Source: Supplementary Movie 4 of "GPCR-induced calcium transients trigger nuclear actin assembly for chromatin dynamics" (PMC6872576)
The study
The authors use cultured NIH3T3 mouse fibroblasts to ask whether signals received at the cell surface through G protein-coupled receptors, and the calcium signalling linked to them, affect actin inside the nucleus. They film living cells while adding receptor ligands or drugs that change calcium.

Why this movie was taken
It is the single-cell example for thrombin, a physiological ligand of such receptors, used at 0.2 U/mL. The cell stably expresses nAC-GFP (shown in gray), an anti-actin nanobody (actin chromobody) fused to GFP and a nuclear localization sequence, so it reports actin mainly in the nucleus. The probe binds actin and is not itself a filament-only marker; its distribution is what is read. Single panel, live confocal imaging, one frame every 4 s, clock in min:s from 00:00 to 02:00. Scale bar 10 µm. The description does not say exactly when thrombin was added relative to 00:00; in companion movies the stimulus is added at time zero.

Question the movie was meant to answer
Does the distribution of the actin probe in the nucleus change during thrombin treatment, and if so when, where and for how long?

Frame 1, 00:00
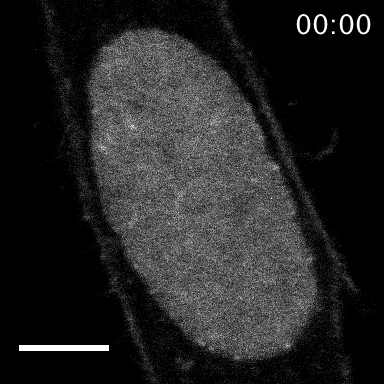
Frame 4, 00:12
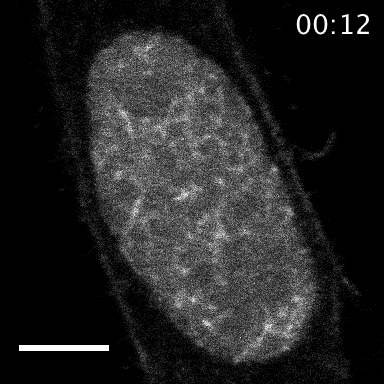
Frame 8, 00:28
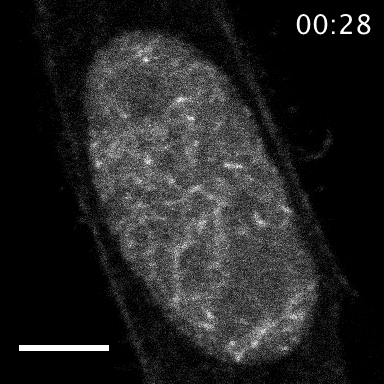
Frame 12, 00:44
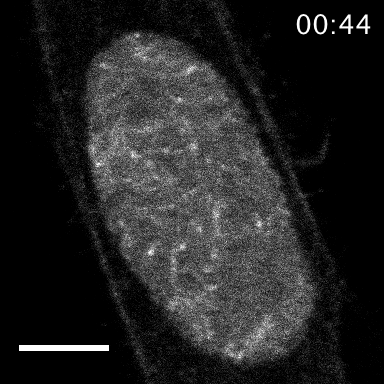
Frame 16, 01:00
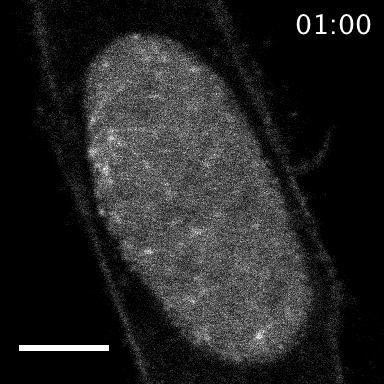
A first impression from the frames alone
Micrometre-scale domains that hold diffuse probe but exclude the filament network. Seen: at 00:00 these areas are as bright as their surroundings. At the peak they are smooth and dimmer, with strands running beside them, and they become even again by about 01:00-01:16. A nucleolus would be expected to be dim from the start. Inference: the nucleus has domains that are permeable to monomer-bound or free probe but do not support or admit filaments. Possible reasons are chromatin density, lack of nucleator, a condensate, or local monomer depletion by the neighbouring bundle. The dimming also acts as a built-in reading of the free probe pool. Focus on a region lacking filaments in this plane only is the main alternative.

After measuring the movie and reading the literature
Nuclear actin strands leave out probable nucleoli
When thrombin makes actin strands form in one filmed mouse cell nucleus, two rounded patches stay almost strand-free and lose about 30% of their diffuse actin-probe signal before refilling; a companion movie of another cell suggests that such patches are nucleoli rather than a new kind of nuclear domain.

What is missing comes first: the thrombin cell has no nucleolar or DNA marker and one optical plane, so the identity of its patches is inferred from other cells.

Thrombin makes a network of actin strands appear in this fibroblast nucleus within 12 s and fade over about a minute. In this one cell, 2 of 2 patches named by the first reader are real. As bright as their surroundings at the start (0.98-1.02), they fall to about 0.7 of the rest at 00:24-00:28, then return to near 1.0 by about 01:00-01:16, while the rest stays flat. At the peak they hold almost no strands, and both lie below every same-size disc elsewhere in the nucleus for strand coverage and for dimming. Against perfect exclusion, strands cross the small region of interest at 01:00-01:12 (5-7%), and that patch is slightly dim again late (0.90-0.96).

The interpretation is half right. Areas that hold probe but largely lack strands are supported; a new type of domain is not needed. In Movie 5, another cell given thapsigargin, an untargeted calcium sensor outlines three rounded bodies that are there before any strands. All 3 of 3 are strand-free at the peak (14.7% coverage outside) and lose about a third of their relative actin-probe signal, then regain it, while the sensor ratio barely moves. Number and shape say nucleoli. Movie 2 shows one void with only a 5% dip. The reader argued that a nucleolus must be dim from the start. Yet nAC-GFP is even over nucleolus-like spots in a strand-free cell of Fig. 4d (by eye), and a related probe is partly nucleolar at rest in another line (PMC12727941). Why nAC-mCherry starts dim (0.74-0.81) and nAC-GFP does not is unexplained.

Mechanism is untested. The likeliest account is that free probe equilibrates between nucleolus and nucleoplasm and is drawn out when it binds strands outside; active export is not excluded. Dense chromatin is less likely, because such regions lack the probe already without stimulation (PMC6675784). Exclusion is not a general rule: DNA damage gives intranucleolar filaments (PMC4577826).

The source paper shows these areas in Figs 1a, 1e and 2d without comment in the text read; Supplementary Fig. 3 was not viewed. What remains new is modest: a measured, reversible loss of diffuse probe in 6 of 6 chosen patches in 3 cells. Variance-based scores of nuclear actin would include this contrast. The movie's scale bar and Fig. 1e disagree about twofold for the same cell.

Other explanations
1. Chance gap or focus effect in this plane only: about 5%. For: single plane. Against: both patches lie outside the full null for coverage and dimming; in Movie 5 the voids coincide with bodies seen before stimulation. A z-stack is the missing test; filaments above or below remain possible.
2. Dense heterochromatin or another condensate: about 8%. For: nAC-GFP avoids strongly DAPI-positive regions in NIH3T3 (PMC6675784). Against: those lack probe already unstimulated, whereas these patches are full at rest; DAPI spots in these cells are small and many (by eye). DNA co-imaging is the missing test.
3. Local monomer depletion by the polar bundle: about 2%. Against: the far patch dims as deeply (0.71 against 0.69). 
4. Display scaling, bleaching or drift: under 1%; rest of nucleus flat and patches recover.
5. Active export of probe or actin from the patch, or altered binding there, instead of passive equilibration: not excluded; would need photobleaching or a non-binding NLS-GFP control. GCaMP in Movie 5 partly serves as that control (constant ratio), but its brightness also depends on calcium.

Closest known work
Nearest: PMC6872576 (source, opened), whose figures show the voids without comment. 
PMC6675784 (opened, passages): same probe and NIH3T3 cells, fixed CLEM; actin absent from strongly DAPI-positive regions; not transient, not nucleolar voids.
PMC12727941 (opened, passages): nAC-TagGFP2 partly nucleolar at rest, filaments in ferroptosis; no transient nucleolar depletion in the passages read.
PMC4577826 (opened, passages): peri- and intra-nucleolar filaments after DNA damage; the opposite outcome under another stimulus.
PMC6053083 (opened, passages): GFP enters nucleoli, slower diffusion; no actin.
PMC11549082 (opened, keyword passages): same calcium-triggered nuclear actin; no nucleolar statement found.
PMC3596250 could not be opened. Left as new: the measured reversible loss of diffuse probe from strand-free patches during calcium-triggered assembly.

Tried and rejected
Bleaching, scaling and drift. First null test contained the patches themselves; replaced by one that leaves them out. Size by threshold failed for the large patch (leaked, solidity 0.67). Lag between dimming and strands not separable at 4 s (best r -0.939 at one frame, -0.934 at zero). Movies 3, 7 and MOESM21 could not be scored. Scale-bar detection in Movie 5 failed, so no micron sizes there. Not runnable: nucleolar marker, DNA stain, z-stack, repeated stimulation of one nucleus.

